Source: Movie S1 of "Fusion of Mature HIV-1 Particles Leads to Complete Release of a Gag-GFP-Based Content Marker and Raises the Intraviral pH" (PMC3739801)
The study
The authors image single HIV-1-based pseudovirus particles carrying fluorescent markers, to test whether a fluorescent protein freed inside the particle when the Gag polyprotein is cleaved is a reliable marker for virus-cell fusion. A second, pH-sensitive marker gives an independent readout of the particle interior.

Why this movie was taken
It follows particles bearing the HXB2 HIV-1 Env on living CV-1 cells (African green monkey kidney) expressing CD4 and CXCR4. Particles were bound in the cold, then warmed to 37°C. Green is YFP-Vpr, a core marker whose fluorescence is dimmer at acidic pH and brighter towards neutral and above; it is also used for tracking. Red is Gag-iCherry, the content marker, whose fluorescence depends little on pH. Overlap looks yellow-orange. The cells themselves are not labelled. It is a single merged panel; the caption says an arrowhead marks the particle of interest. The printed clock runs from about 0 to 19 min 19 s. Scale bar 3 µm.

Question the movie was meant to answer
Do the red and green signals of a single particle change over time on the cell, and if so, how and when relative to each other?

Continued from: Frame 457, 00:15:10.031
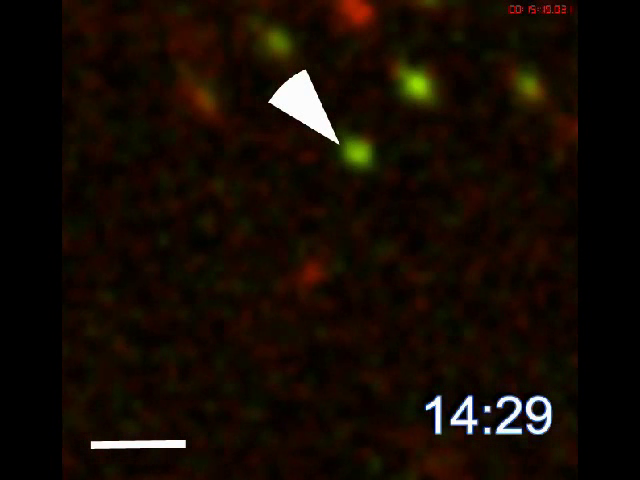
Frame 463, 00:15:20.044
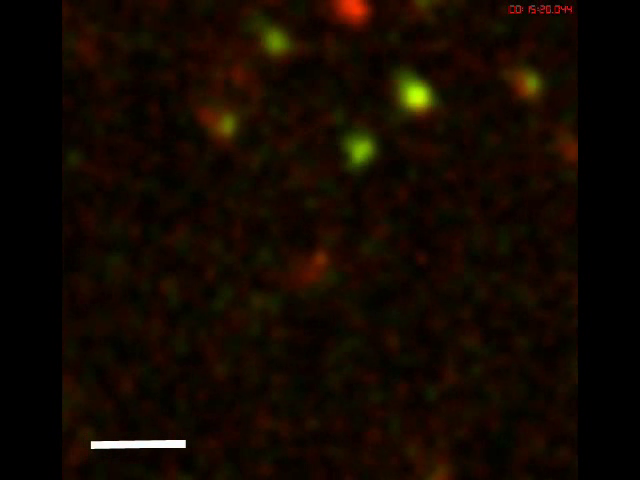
The arrowed particle remains emptied for another 10 s. Its core keeps YFP-Vpr compact and about as bright, with no iCherry returning, more than 70 s after the loss. The dual-marked particles nearby and the iCherry-only particle still show iCherry, so the loss belongs to this particle. The steady YFP-Vpr suggests that the core's surroundings have stayed near the pH reached after release, with no sign of re-acidification or of the core dispersing.

The core moves only about 0.15 µm, within jitter, so it is probably still held near the fusion site. The central particle moves about 0.3 µm the opposite way, so the two do not travel together here, though the steps are too small to reject a shared patch of cell. Its YFP-Vpr brightens and its centre looks more mixed by 15:20, probably from better focus, since it cannot gain content.

A smeared mixed-signal particle advances nearly 1 µm toward the core and becomes more compact, as expected from a mobile particle slowing or coming into focus.

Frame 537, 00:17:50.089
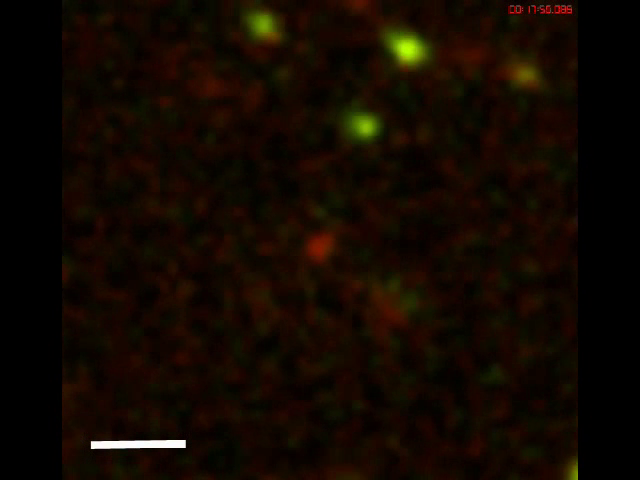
The arrowed particle stays emptied for another two and a half minutes. No iCherry has returned for nearly four minutes since the loss. YFP-Vpr remains one compact spot that only flickers around the same level, so most of it still travels with the core, and the surrounding pH shows no lasting change. This persistence fits fusion, although membrane rupture in neutral medium remains possible.

The core moves about 0.8 µm, and the iCherry-only particle about 0.6 µm in nearly the same direction. The core therefore probably still rides a slowly moving part of the cell rather than diffusing freely or moving rapidly along microtubules. The central particle goes farther, about 1.5 µm, so these passengers are not rigidly linked.

A mobile mixed-signal particle appears beside the iCherry-only one by 17:00, passes it, and lies about 2.5 to 3 µm away at the end. The iCherry-only particle is left unchanged, so this was an encounter, not content exchange.

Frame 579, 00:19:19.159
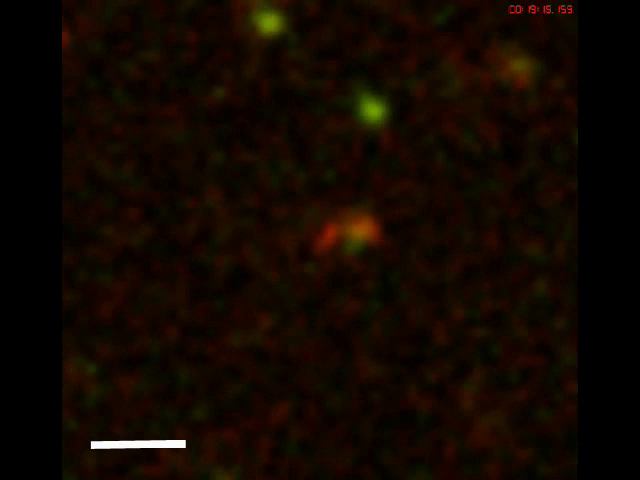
The arrowed particle ends the movie still emptied. No iCherry has returned in the five minutes since its abrupt loss, while most YFP-Vpr remains in one compact spot with the core. That spot is now about 7% dimmer than in the first minute after release, a small, gradual decline with no step that would indicate re-acidification. In other work, cores of fused HXB2 particles shed YFP-Vpr over minutes [PMC4625717], so slow shedding may be starting here, though focus or bleaching could account for so little. Fusion remains the best explanation, with rupture in neutral medium not excluded. The core and the iCherry-only particle move about 0.5 µm in nearly the same direction, again as if carried by one slowly moving part of the cell, while the central particle outpaces them and leaves the view by about 19:00.

The mobile mixed-signal particle lingers until 18:30, jumps nearly 3 µm by 18:45, then returns toward the iCherry-only particle and lies about 1 µm from it at the end. Its markers separate at 18:45 but coincide again at 19:00, so motion between exposures explains the split, not content release. It is probably loosely attached or carried in an endosome.

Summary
HIV-1 Env binds CD4 and CXCR4, then refolds to merge the viral membrane with a cell membrane. Protease-freed iCherry can escape through a sufficiently wide pore, while YFP-Vpr stays with the core at first and reports its pH. For 14 minutes the arrowed particle kept both markers in a constant proportion; their balance scattered from frame to frame, but no lean outlasted that scatter. Between 14:05 and 14:10, one 5 s step, iCherry fell to background while YFP-Vpr stayed compact and became about two and a half times brighter. No iCherry returned through 19:19, and YFP-Vpr declined only about 7%, which fits fusion followed by dilution of iCherry into the cytosol. Meanwhile the arrowed, central and iCherry-only particles travelled slowly together, probably carried by one moving part of the cell. Other particles met and parted, or jumped by micrometres, as loosely attached or endosomal particles might. Several of these encounters briefly resembled content loss, but later frames showed separate objects.

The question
Yes, both signals of the arrowed particle change, abruptly and together. Both markers are present at 0:00, 2:25, 8:09, 13:40 and 14:05. iCherry is gone at 14:10 and stays gone, and YFP-Vpr jumps in the same 5 s step, peaks one frame later and then holds a slightly lower level. Their order within that step is unresolved. The rise fits a core moving from a mildly acidic viral interior to cytosolic pH, the explanation given for other fusing particles with these markers [PMC4625717]. One particle cannot exclude membrane rupture in neutral medium, or locate fusion at surface or endosome. In later work, spontaneous iCherry loss unrelated to fusion was seen with a different surface label but not with YFP-Vpr/Gag-iCherry particles [PMC4749635], which favours fusion here.

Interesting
YFP-Vpr held steady until release, so there is no sign that the particle acidified first; a 30% fall lasting 50 s would have stood out from the flicker. It probably fused at the surface or from a compartment that had not acidified. Later work in other cells saw HIV-1 fuse only with pH-neutral endocytic vesicles and not with acidified ones [PMC10510587]. A pH sensor outside the particle and a membrane marker would test this here.

The YFP-Vpr brightening might not be purely a pH effect: iCherry packed beside YFP could quench it by energy transfer, so losing iCherry would unquench it. This is a guess. In a companion movie of ASLV particles, YFP-Vpr dims and recovers while iCherry stays, so pH alone can produce a large change. Bleaching iCherry in intact particles, or using a pH-insensitive core marker, would separate the two.

The arrowed and iCherry-only particles each moved about 5–6 µm by 13:40, and both then moved about 2 µm in similar directions after release. The core may therefore remain attached to the same cell structure after fusion. I am fairly confident of the shared motion, but not of its cause. Labelled membrane, actin and microtubules, with drug disruption, could identify the carrier.

